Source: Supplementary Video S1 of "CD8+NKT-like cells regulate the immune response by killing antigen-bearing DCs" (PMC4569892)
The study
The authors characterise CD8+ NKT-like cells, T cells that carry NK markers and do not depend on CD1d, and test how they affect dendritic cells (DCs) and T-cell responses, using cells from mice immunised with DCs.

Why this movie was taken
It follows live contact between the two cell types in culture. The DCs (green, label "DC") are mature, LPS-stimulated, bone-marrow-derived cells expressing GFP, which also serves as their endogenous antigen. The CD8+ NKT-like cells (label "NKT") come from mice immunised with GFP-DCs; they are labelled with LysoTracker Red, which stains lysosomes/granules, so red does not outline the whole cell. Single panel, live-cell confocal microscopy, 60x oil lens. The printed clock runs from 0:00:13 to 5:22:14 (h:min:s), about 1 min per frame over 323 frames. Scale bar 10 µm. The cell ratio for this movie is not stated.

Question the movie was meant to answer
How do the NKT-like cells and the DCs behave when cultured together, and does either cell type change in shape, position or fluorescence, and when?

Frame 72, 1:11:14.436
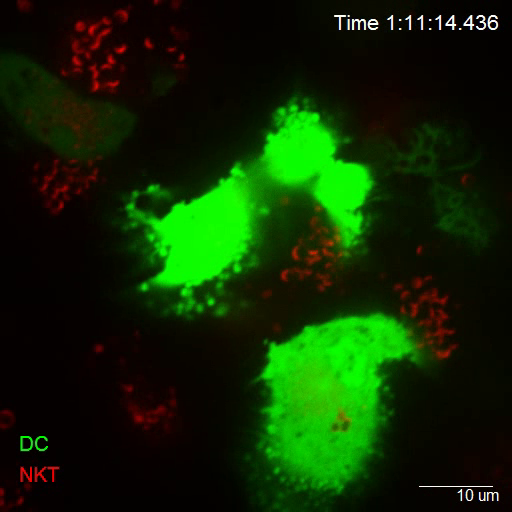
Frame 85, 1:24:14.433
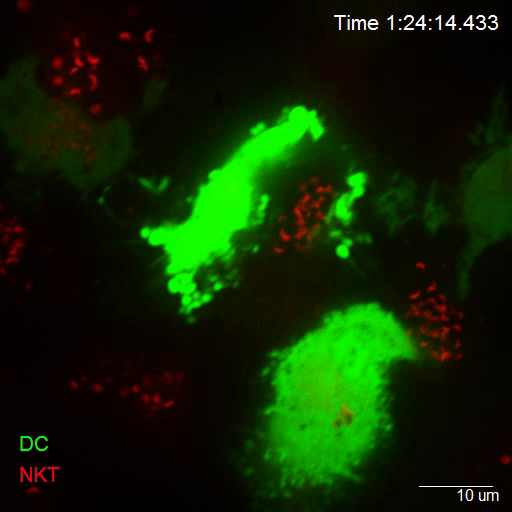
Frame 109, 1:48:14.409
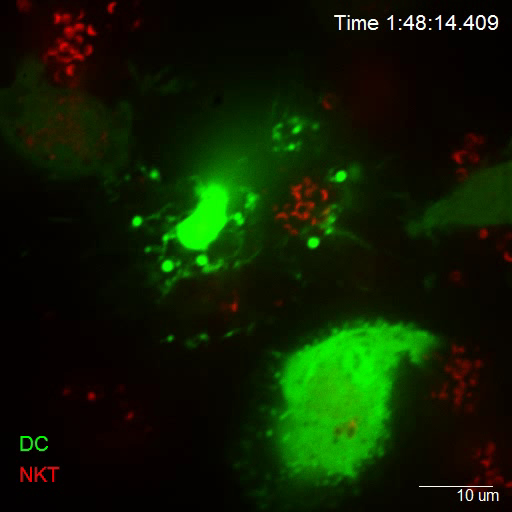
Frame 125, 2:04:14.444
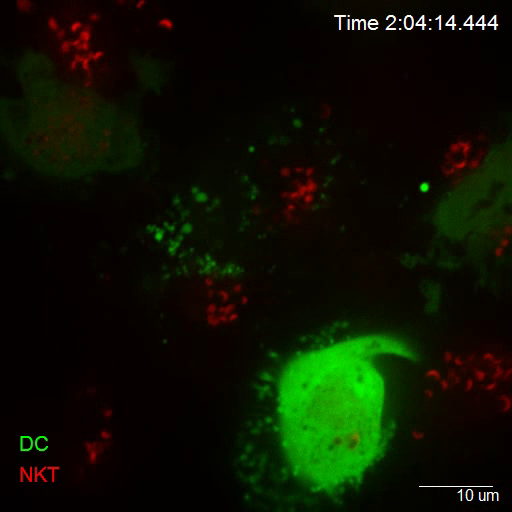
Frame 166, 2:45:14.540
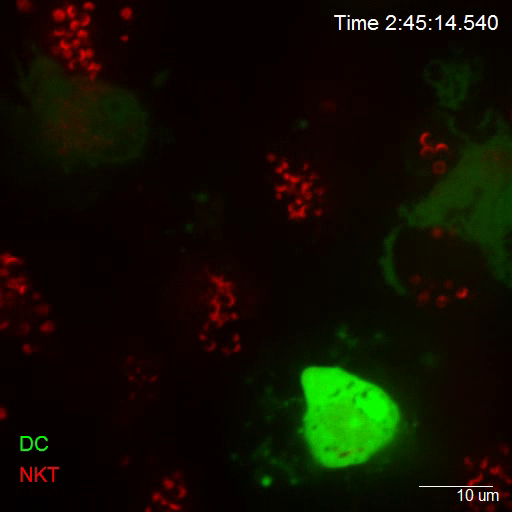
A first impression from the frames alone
Fragmentation starts in the DC process that an NKT-like cell had touched. In the frames, the folded DC's arm lining the central granule cluster becomes knobbly and breaks into GFP-filled pieces (about 1:19-1:24) while its far body stays whole. In the large DC, the hook that granules left at about 1:57-2:00 frays and sheds its tip (2:11-2:31) before the body rounds. Damage at the contact site is the movie's best spatial hint that contact matters, and better than timing alone. It could be a local lethal hit, local loss of adhesion or actin, or pulling by the motile lymphocyte. Thin processes may also simply retract first in any stressed DC. Far-end blebs also appear early in the folded DC, which weakens a strictly local reading.

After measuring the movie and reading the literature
Cell break-up is not concentrated where killers touch
In 0 of 2 dendritic cells examined did beading clearly begin beside the killer cell's labelled granules, so the break-up of two touched processes does not show that damage starts at contact; with two cells and no control, the cause stays untested.

What would settle this is missing: a DC-only or wrong-antigen movie, a membrane label on the lymphocyte, z-stacks, and a reporter of perforation or death. So cause and mechanism are untested. What can be asked is where, in two dendritic cells (DCs), beading appears relative to the granules that mark NKT-like cells.

Both reported late events are real. The folded DC's arm, lined by granules, breaks up between about 1:18 and 1:24 and is lost from this plane before the cell's other parts. The large DC's hook frays and sheds a bead at about 2:11-2:31, before the body rounds.

A start at contact is clear in neither cell. The large DC is evidence against it. Granules sat within 2 µm of its hook in 100 of 158 frames, yet the hook stayed almost bead-free; the far-left margin, approached in 14 frames, gathered about ten times the bead area. The hook frayed only with granules 6-8 µm off. The folded DC is mixed. Its top and left carry beads 40-50 minutes before the arm breaks and hold most of them for that time. But the arm had the densest beading in a brief earlier episode (0:26-0:32) and again after it broke.

Across thresholds, beads are not significantly denser near granules than an angular shift would give; nor do they significantly avoid them. The method does detect beads planted on the granule side.

The likeliest reading, about 60%, is retraction of a dying adherent cell, which leaves beaded material around its old outline. The nearest paper opened describes such footprints in other apoptotic cells; what remains here is at most a possible DC example. The source's Figure 5d, the same field apparently in another plane, shows bead trails round all three parts and compact lumps in the arm and top lobe when the movie shows mostly dots. So part of the arm's loss is focal.

Evidence against this reading should be weighed: the arm does fail first in-plane, the far-left margin was briefly visited by granules before it beaded, granules understate the lymphocyte's edge, and a local hit may kill an hour or more later without local beads. The arm may even be a separate cell.

The paper states killing within two hours and marks shape change on the left body; its population assays of antigen-specific killing are not challenged here. The conclusion is narrow: in these two cells, the site of break-up is not good evidence for damage at contact.

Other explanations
1. Local lethal hit or cortex damage at the contact site, about 10%. For: the arm lies about 1 µm from granules for most of the hour, is lost first, and is the densest beading site at f27-33 and f86-90. Against: no significant bead excess near granules in either DC; the hook stayed clean through 100 frames of proximity and frayed after granules left. A delayed hit is not excluded.
2. Pulling by the motile lymphocyte, about 7%. For: hook tip points at granules until f119, with a red fleck at the tip. Against: fraying comes 12-30 min later, granules 6-8 µm off.
3. Mainly a focal effect, about 10%. For: lumps persist in Figure 5d. Against: knobs and fragments are resolved in-plane.
4. A hit elsewhere or by an unseen part of an NKT cell, about 8%. For: granules within 2 µm of the far-left margin at f4-11, f24-25 and briefly later. Against: the right margin had 19 such frames and hardly beaded.
5. The arm is a separate small DC or another cell's lobe, about 5%. For: it begins as separate green islands here and in Figure 5d; its round bits fade at f117-120, before the body lyses at f122-124. Cannot be settled in one plane.

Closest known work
Nearest: PMC12528690 (passages opened): apoptotic adherent cells retract and leave a substrate-bound 'footprint of death' within the old outline, rounding into vesicles of about 2 µm. Same: beads left around the former outline as the body shrinks. Differs: the passages read use drug-induced apoptosis in other cell types, without lymphocytes; apoptosis is unproven here. Left as new: only a possible DC example beside killer lymphocytes, in 2 cells.
PMC4490561 (passages opened): apoptotic monocytes make beads-on-a-string that shear off. Same: beaded strings. Differs: they protrude outwards after blebbing.
PMC8410835 (passages opened): perforin-dependent calcium signals originate at the CTL-tumour contact; death follows the last hit by about 1-2 h. Same: contact with delayed death, so a local hit need not leave local beads. Differs: no contact-first fragmentation in passages read.
PMC3359309 (abstract opening only): CTL kill DCs; not opened.
PMC4569892: source paper, passages opened, above.

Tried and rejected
Near/far bead density at 3 and 5 µm and several green thresholds, then three opening radii, two red thresholds and an angular-shift null: no significant contact excess, but no significant avoidance either, so an earlier wording that break-up 'does not start' at contact and favours margins facing away was too strong and is withdrawn. Sector dwell versus bead load: clear in the large DC only. Onset by sector in the folded DC: mixed. Third DC, upper left: undecided because of an old green strip round its concavity and the gain change at 269-270. Planted-bead control passed. No across-cell statistics are possible with two DCs.

